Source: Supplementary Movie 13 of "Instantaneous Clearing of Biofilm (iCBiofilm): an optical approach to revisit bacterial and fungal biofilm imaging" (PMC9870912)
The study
The authors soak bacterial and fungal biofilms in media that match their refractive index, so that light scatters less, and image them in three dimensions, either fixed or alive.

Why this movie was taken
It is the live-imaging test on a fungus. Candida albicans strain SC5314 is grown in a glass-bottomed dish in RPMI-MOPS medium (pH 7.0) containing 24% (w/v) iodixanol, the refractive index-matching agent, and 1 µM MitoTracker Deep Red, a dye that labels mitochondria according to their membrane potential. Images come from a Leica THUNDER system. After a title card, there is one 3D view in a box with axes in µm: x and y run to just over 600 µm, z to 200 µm. Colour does not separate different markers; it is a heat map of height, from red (0 µm) through yellow and green to blue (200 µm), with the key at upper right. The clock at lower right reads hours:minutes:seconds and reaches about 23 h 45 min.

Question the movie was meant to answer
How are the fungal cells arranged in three dimensions, and how does this arrangement change, if at all, over about a day?

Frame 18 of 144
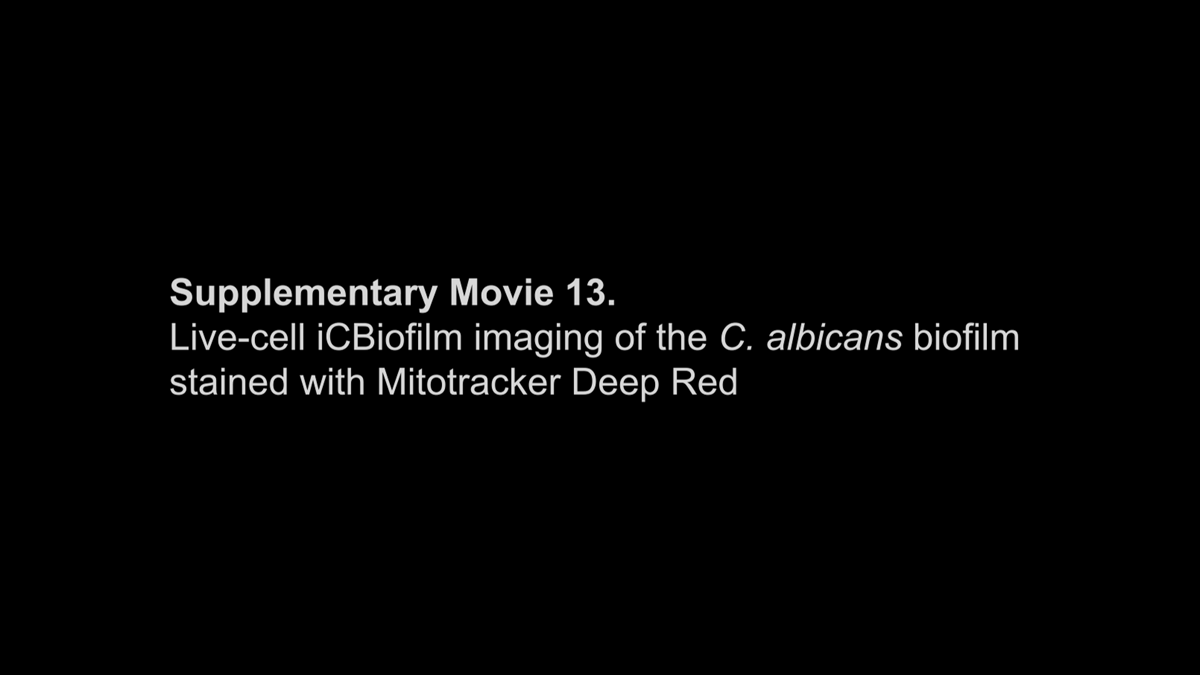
Candida albicans builds a biofilm by attaching yeast cells to a surface and then switching many of them to filamentous growth. In other studies, adhesins such as Als3 and Hwp1 hold the cells to the surface and to each other, while hyphae extend from their tips, branch and interlock into a mesh embedded in a glucan- and mannan-rich matrix. RPMI at neutral pH favours this switch, especially at 37 °C, partly by relieving the pH- and nutrient-dependent restraint on the hyphal programme.

MitoTracker Deep Red enters cells as a cation drawn by the mitochondrial membrane potential, so its signal should mark respiring cells and filaments; matrix, and cells with depolarised mitochondria, should stay largely dark. Iodixanol brings the medium's refractive index closer to that of the cells, letting light out of deep layers, and it adds little osmotic load, so growth can probably continue.

The experiment asks whether the fungus stays as a layer on the glass or builds upward over a day, and how its filaments are arranged. The biofilm's state is still unknown: this frame is only the title, naming the organism and dye, with no cells shown, so the starting density, form and height must come from the first 3D view.

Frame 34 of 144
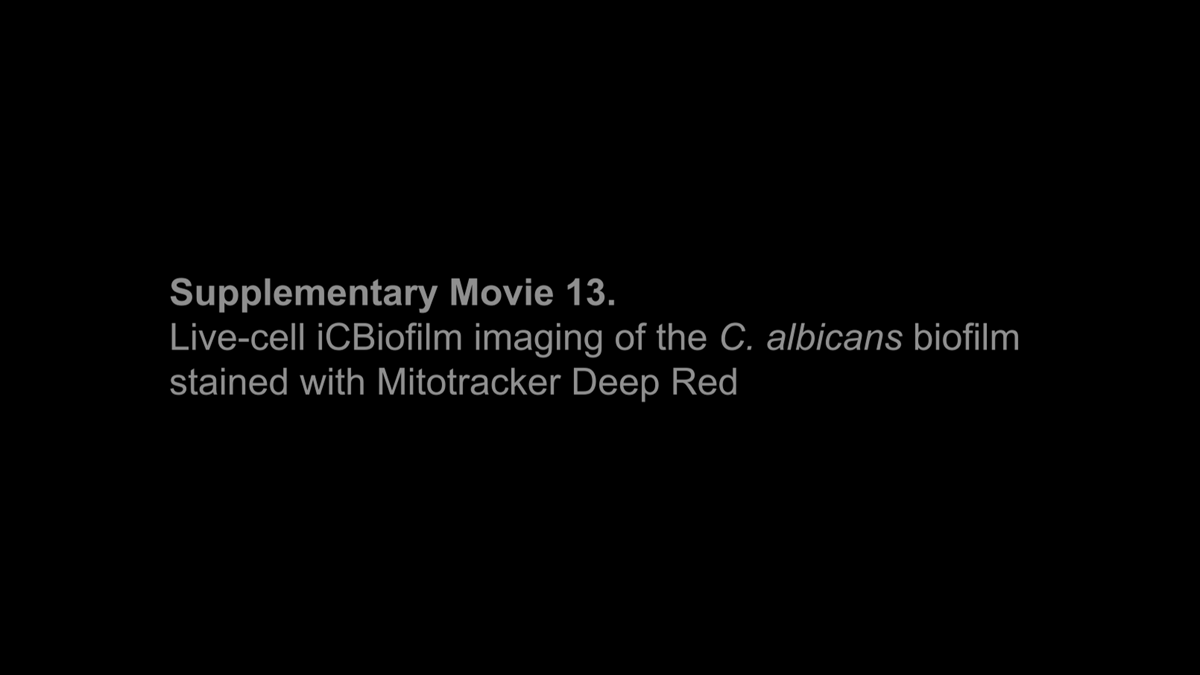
The fungus has not yet come into view: the title is still showing and fading out, so this interval carries no evidence about the cells, their mitochondria or their growth, and no experimental time can be assigned to it.

The first 3D view can separate two starting points. If the yeast have only recently attached, respiring cells should lie as a thin layer near the glass, and any later signal higher up would have to come from hyphae extending, budding, or cells lifted by the growing mesh. If the biofilm is already established, labelled filaments should span much of the depth from the outset, and later change would more probably be infilling, rearrangement or loss of membrane potential. Because MitoTracker reports potential as well as the presence of cells, a gain or loss of signal alone will not prove growth or death; displacement or lengthening of filaments would be stronger evidence.

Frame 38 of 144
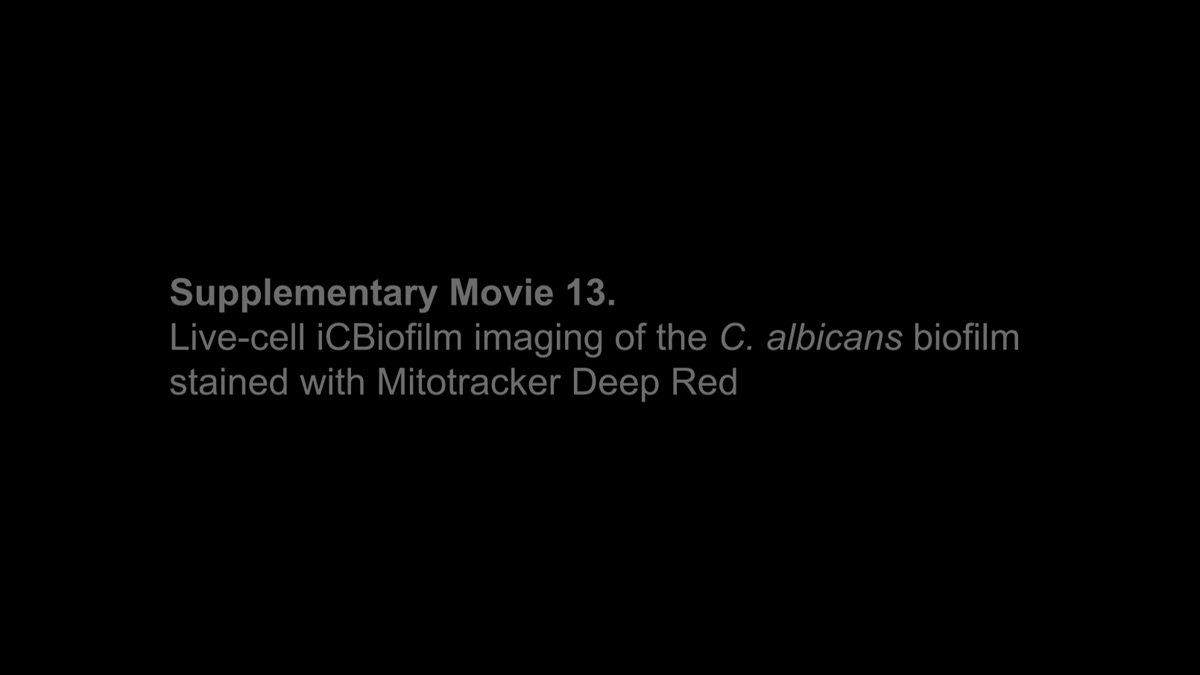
The biofilm is still out of view, with only the fading title on show, so nothing about the fungus can be read from this interval: the dimming belongs to the lettering and says nothing about MitoTracker uptake or membrane potential.

One point is worth settling before the cells appear. Height in a Candida biofilm can be gained in two ways, and they should look different in the depth map. Hyphae grow at their tips, so upward extension would add labelled filament above an existing layer while the older segments stay in place. A mesh that is lifted or detaches from the glass would instead carry whole groups of cells to a new height together. In other work, control hyphae extend at about 0.25–0.37 µm per minute, or 15–22 µm per hour (PMC8546852), so a day would be ample for filaments to cross the 200 µm depth if growth continues here at anything like that rate.

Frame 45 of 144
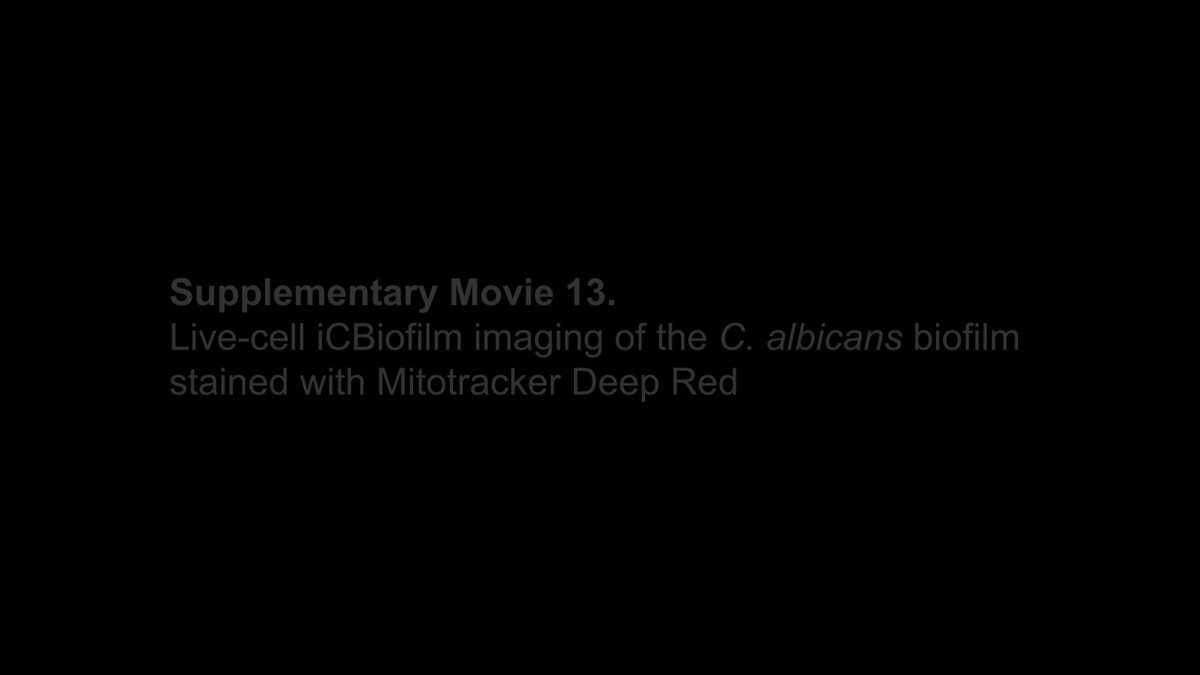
The biofilm is still hidden behind the last of the fading title, so this interval shows nothing about the fungus: no cells, mitochondria or filaments can be seen, and no experimental time can be assigned to it. Its starting height, its density and whether it is already filamentous remain open until the 3D view appears.

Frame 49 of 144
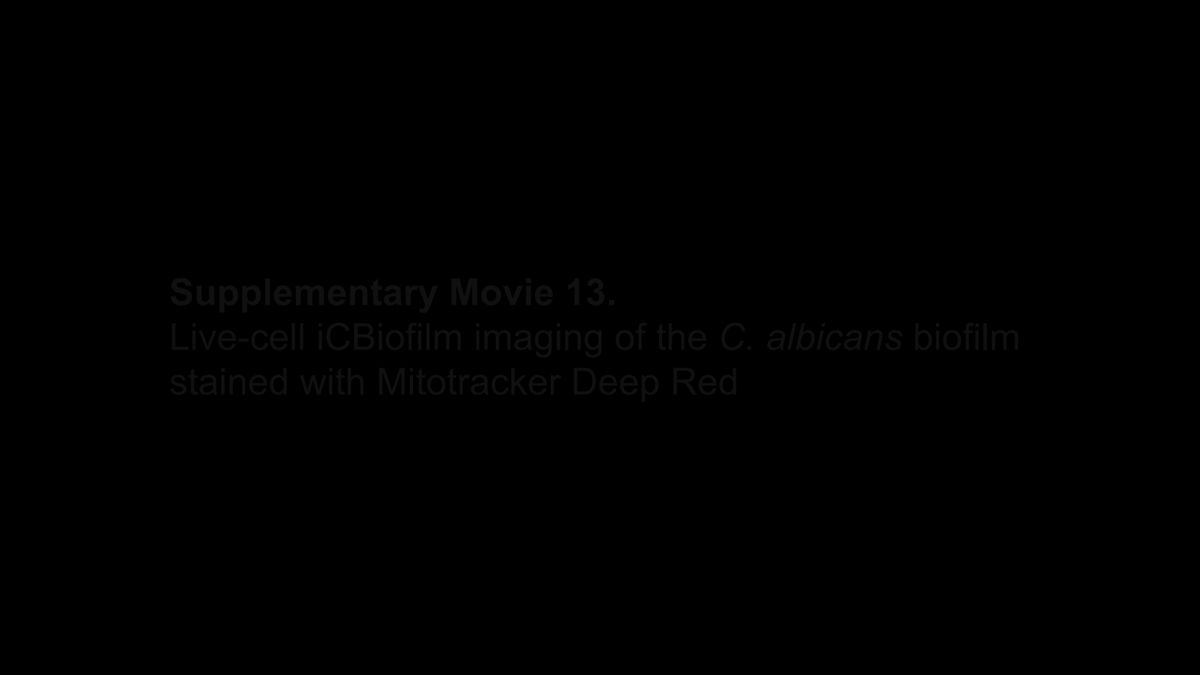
The biofilm has still not appeared: only the last trace of the title remains, so this interval gives no evidence about the cells, their mitochondria or their growth, and the clock has not started.

One physiological point will matter when the first view arrives. In other studies, Candida albicans in dense biofilms consumes oxygen faster than it diffuses in, so cells near the base can become hypoxic while those nearer the medium keep respiring. If that happens here, MitoTracker signal could weaken near the glass as the mesh thickens, even though the cells there remain in place and alive. Poor dye penetration or residual light scattering could also produce uneven signal with depth, so a dim layer should not be read as empty without other evidence.

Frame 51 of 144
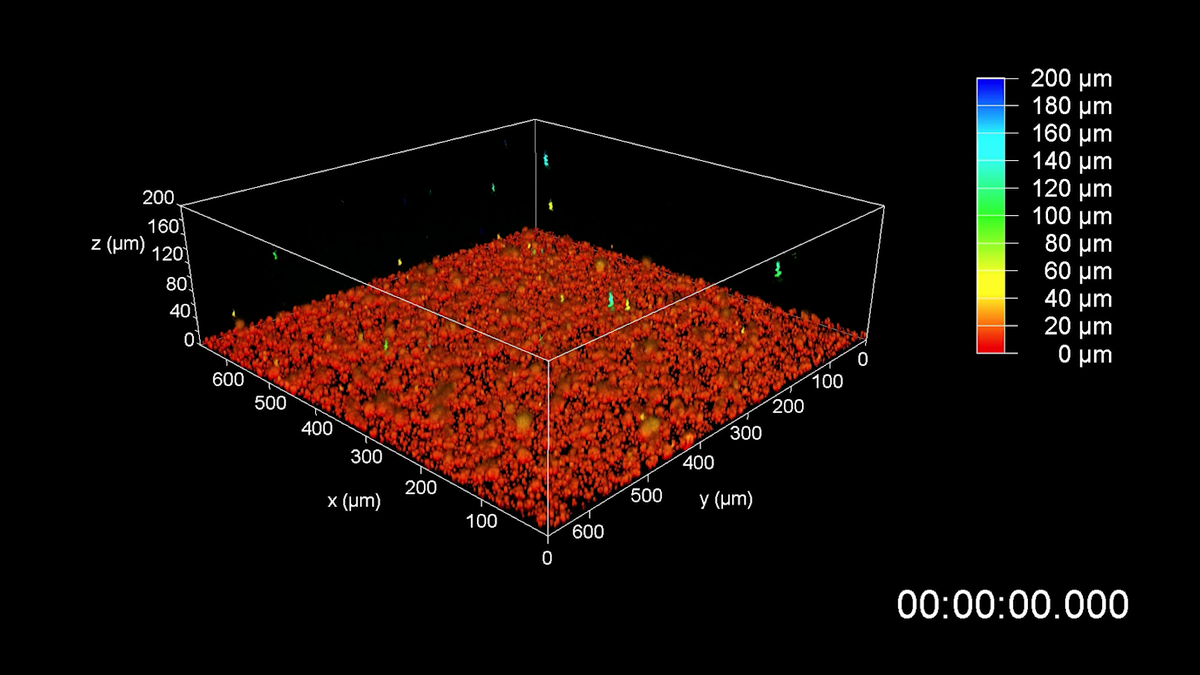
The biofilm starts at the attachment stage: at clock zero Candida albicans covers the glass as a nearly confluent layer of rounded, MitoTracker-labelled cells within about the lowest 20 µm, with small unoccupied gaps between them. This is the recently attached starting point rather than an established mesh, since no filaments can be made out and the volume above is almost empty. The label indicates that these cells hold a mitochondrial membrane potential in iodixanol medium.

Scattered mounds rise to perhaps 20–40 µm. They are probably clumps of yeast that settled together or stuck by cell-wall adhesins, though their hazy outlines may exaggerate their height. The few isolated specks at roughly 50–150 µm have no visible connection to the layer, so they are probably unattached cells still sinking or drifting, stretched vertically by movement during the z-scan or by axial blur, rather than hyphae. Signal that later rises continuously from this layer would therefore point to growth.

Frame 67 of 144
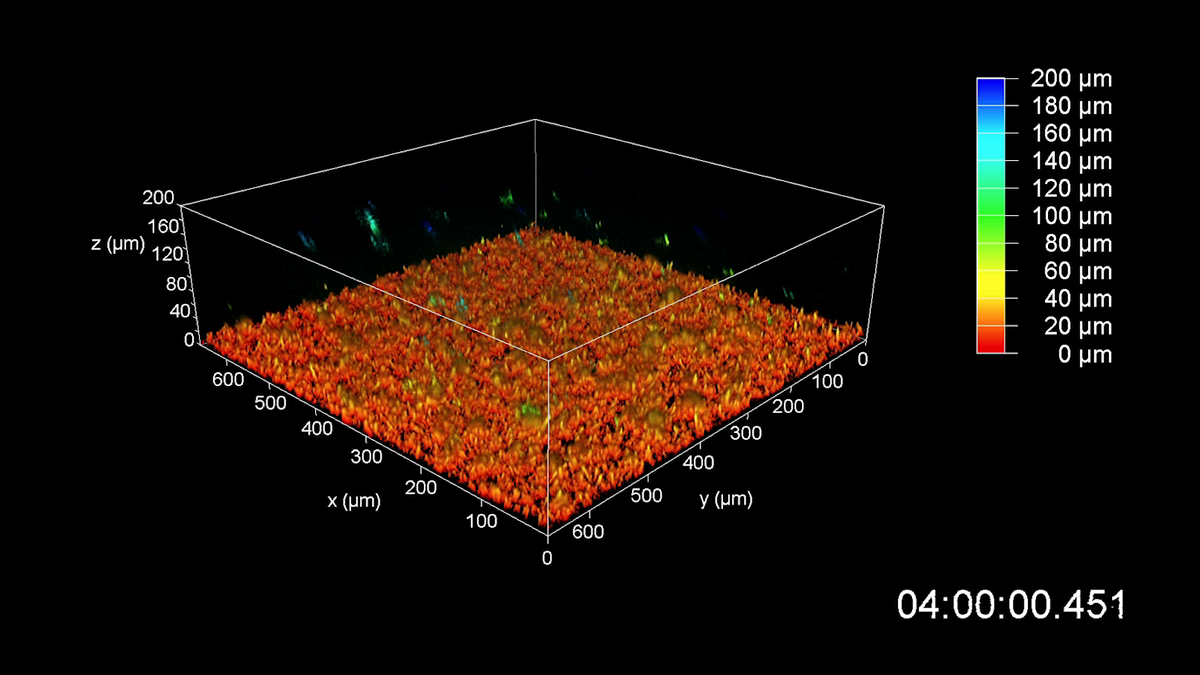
The attached yeast have begun to grow upward, probably by sending out germ tubes, the first step of the hyphal programme. For about the first two hours the layer keeps its rounded cells and its height, but it is not frozen: neighbouring cells shift against each other and the small gaps narrow, probably through settling, loose attachment and some budding. From roughly 2 h 15 min the first cells lengthen, clearly so by 2 h 30 min, and by 4 h most of the layer bears short upright projections reaching about 20–35 µm. As they form, the pattern of cells becomes steadier from one view to the next, so attachment has probably firmed up. The base and the larger mounds stay in place, which favours growth from anchored cells over lifting of the layer, and axial blur alone would not develop with time. The lag fits the time needed to switch on hyphal genes and polarise actin and secretion toward one tip. Crowding probably leaves upward as the freest direction, perhaps helped by oxygen or nutrient gradients.

The suspended cells become more numerous, peaking near 2 h, then appear as fewer, larger clusters, so settling alone, as I suggested earlier, is insufficient: cells probably also drift in or detach, and some may aggregate.

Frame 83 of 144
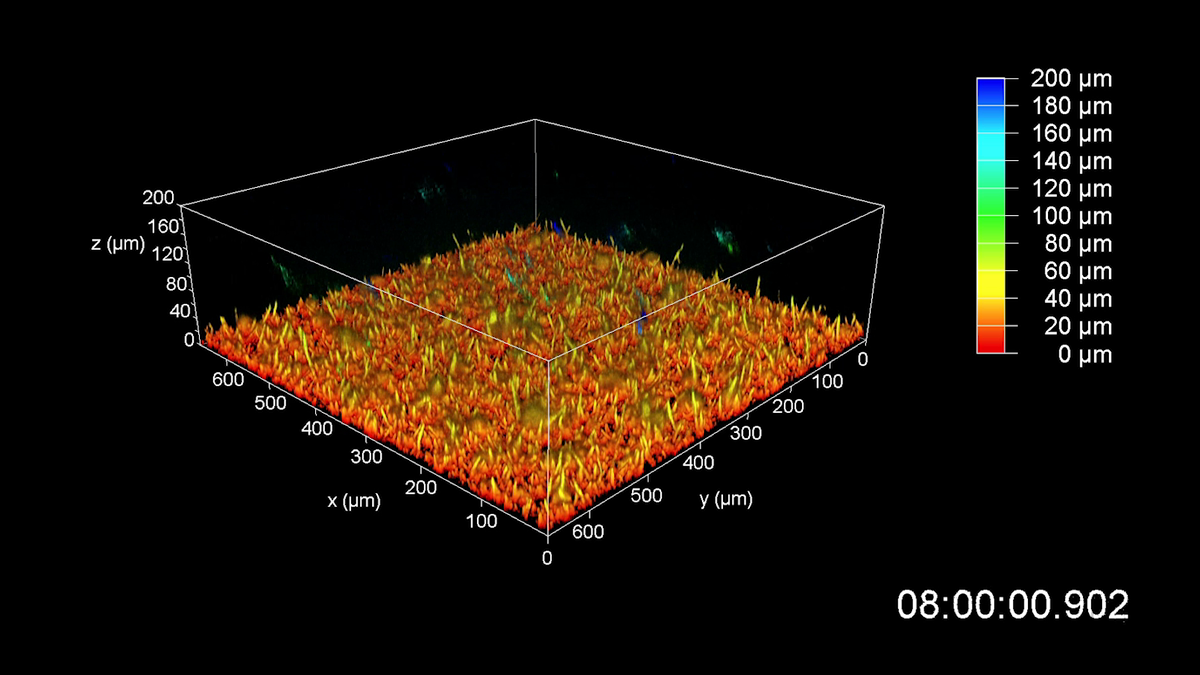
The anchored Candida albicans cells are now extending true filaments, so the short projections at 4 h look like germ tubes becoming hyphae. Lengthening is gradual: from about 5 to 6 h a scattered subset rises past its neighbours, and by 8 h this minority stands at about 40–60 µm, a few perhaps higher, above a general level of roughly 30–40 µm, while the base and mounds stay put. This fits tip growth, with vesicles feeding new wall to the apex. Tips gain only roughly 5–10 µm per hour in height, slower than the rates I quoted earlier, although tilt hides some length; crowding, temperature, iodixanol or dye and light stress could contribute.

The cells are not in step: many remain short, probably because they switched later or lack space or nutrients. MitoTracker marks the new lengths, so polarised mitochondria probably move or multiply into them. The filaments still stand largely apart, without a clear mesh.

Most suspended clusters come and go, but one small labelled cluster appears beside a mound at 6 h 15 min, where none was seen 15 min before, and stays there at about 55 µm through 8 h. Its sudden arrival points to capture by the rising projections rather than local budding.

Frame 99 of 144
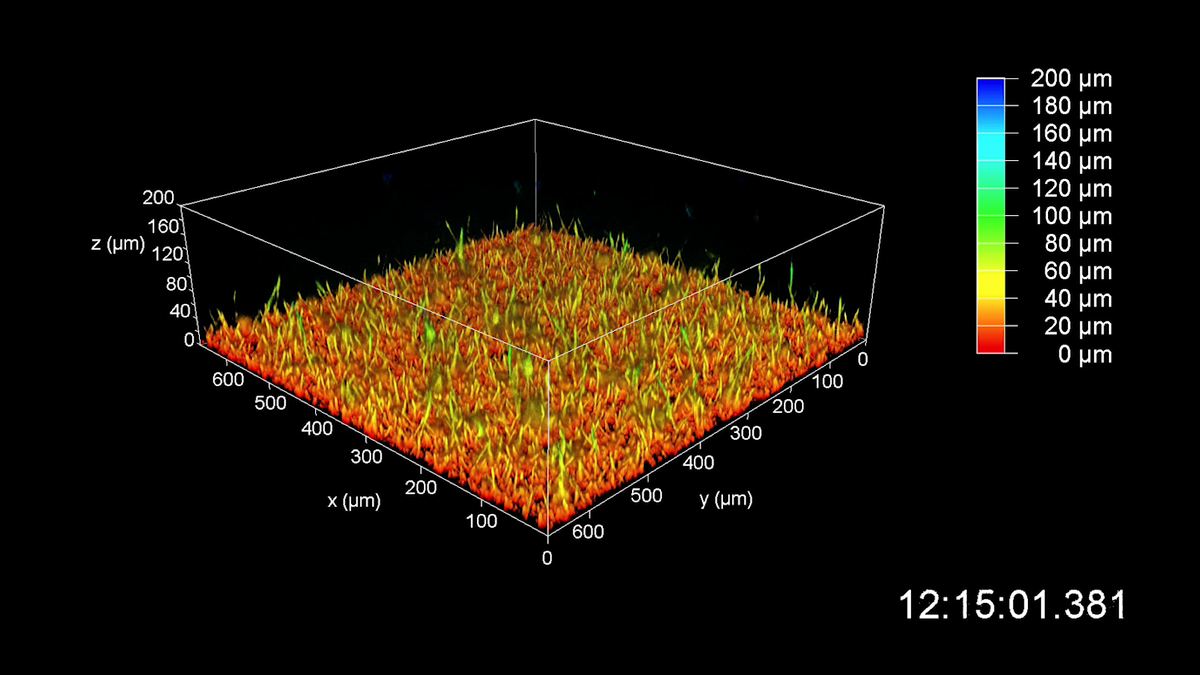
The hyphae keep extending and more of the layer joins in, so Candida albicans is turning a carpet of anchored cells into an upright canopy. Tips that stood at about 40–60 µm at 8 h reach roughly 60–100 µm by 12 h 15 min in the tallest filaments. The gain is gradual: most leaders I can follow add about 6–8 µm per hour in height and the fastest about 11, which suggests sustained tip growth without a clear burst. The base and mounds hold their positions, so the mat is still not lifting.

The height differences widen: tall filaments probably keep their head start, while the crowded cells below remain short. MitoTracker still marks both the base and the tips, giving no sign of a depolarised lower zone. The filaments lean and overlap more, but a locked mesh is not evident.

Large suspended clusters become scarce after about 9 h, yet two lodge in the canopy. One appears at 11 h 30 min around an upright hypha that was already standing there, and a second appears at 12 h among other upright filaments; both sit at about 60–70 µm and are still in place at 12 h 15 min. Each arrives at full size within 15 min, far too fast for local budding, so the hyphae are probably snagging drifting cells, as with the smaller cluster caught earlier, which also remains.

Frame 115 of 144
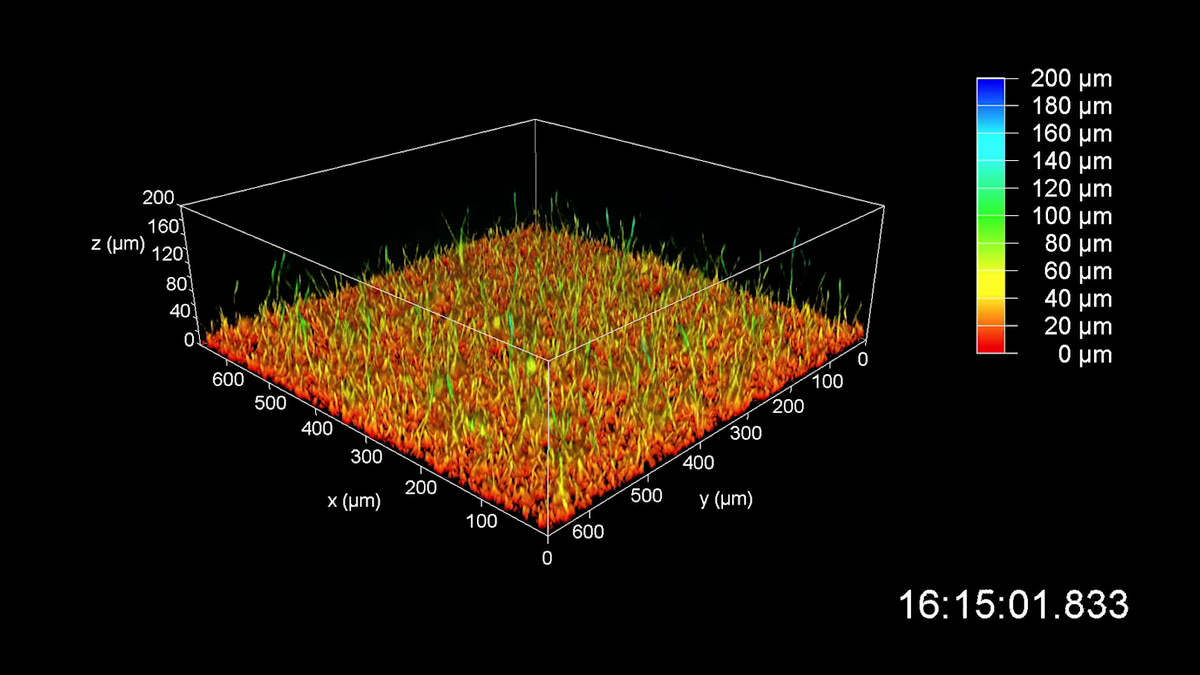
The tallest hyphae are still extending, and the canopy is increasingly split between a few leaders and a dense lower layer. Their tips rise from roughly 60–100 µm to about 100–140 µm by 16 h 15 min, and one filament near the middle can be followed lengthening in place. The gain in the leaders I can follow is about 6–12 µm per hour, with no sign of a plateau. Many neighbours remain below about 60 µm, probably because they germinated late or compete poorly for space and nutrients.

The larger compact body that arrived at 12 h stays at about 62 µm while nearby tips rise past it, and the smaller one caught earlier stays at about 55 µm. If they are stuck to hyphae, they mark older segments that do not move, as tip growth predicts. Neither visibly grows, which fits captured clusters rather than budding colonies. Capture is not always lasting: the cluster that lodged at 11 h 30 min is gone by 13 h 30 min, leaving a longer, leaning hypha where it sat. Other suspended clusters still pass through without staying.

MitoTracker marks the leaders almost to their tips and still marks the base, so potential appears to be kept throughout. The filaments remain mostly upright, without a clear interlocked mesh.

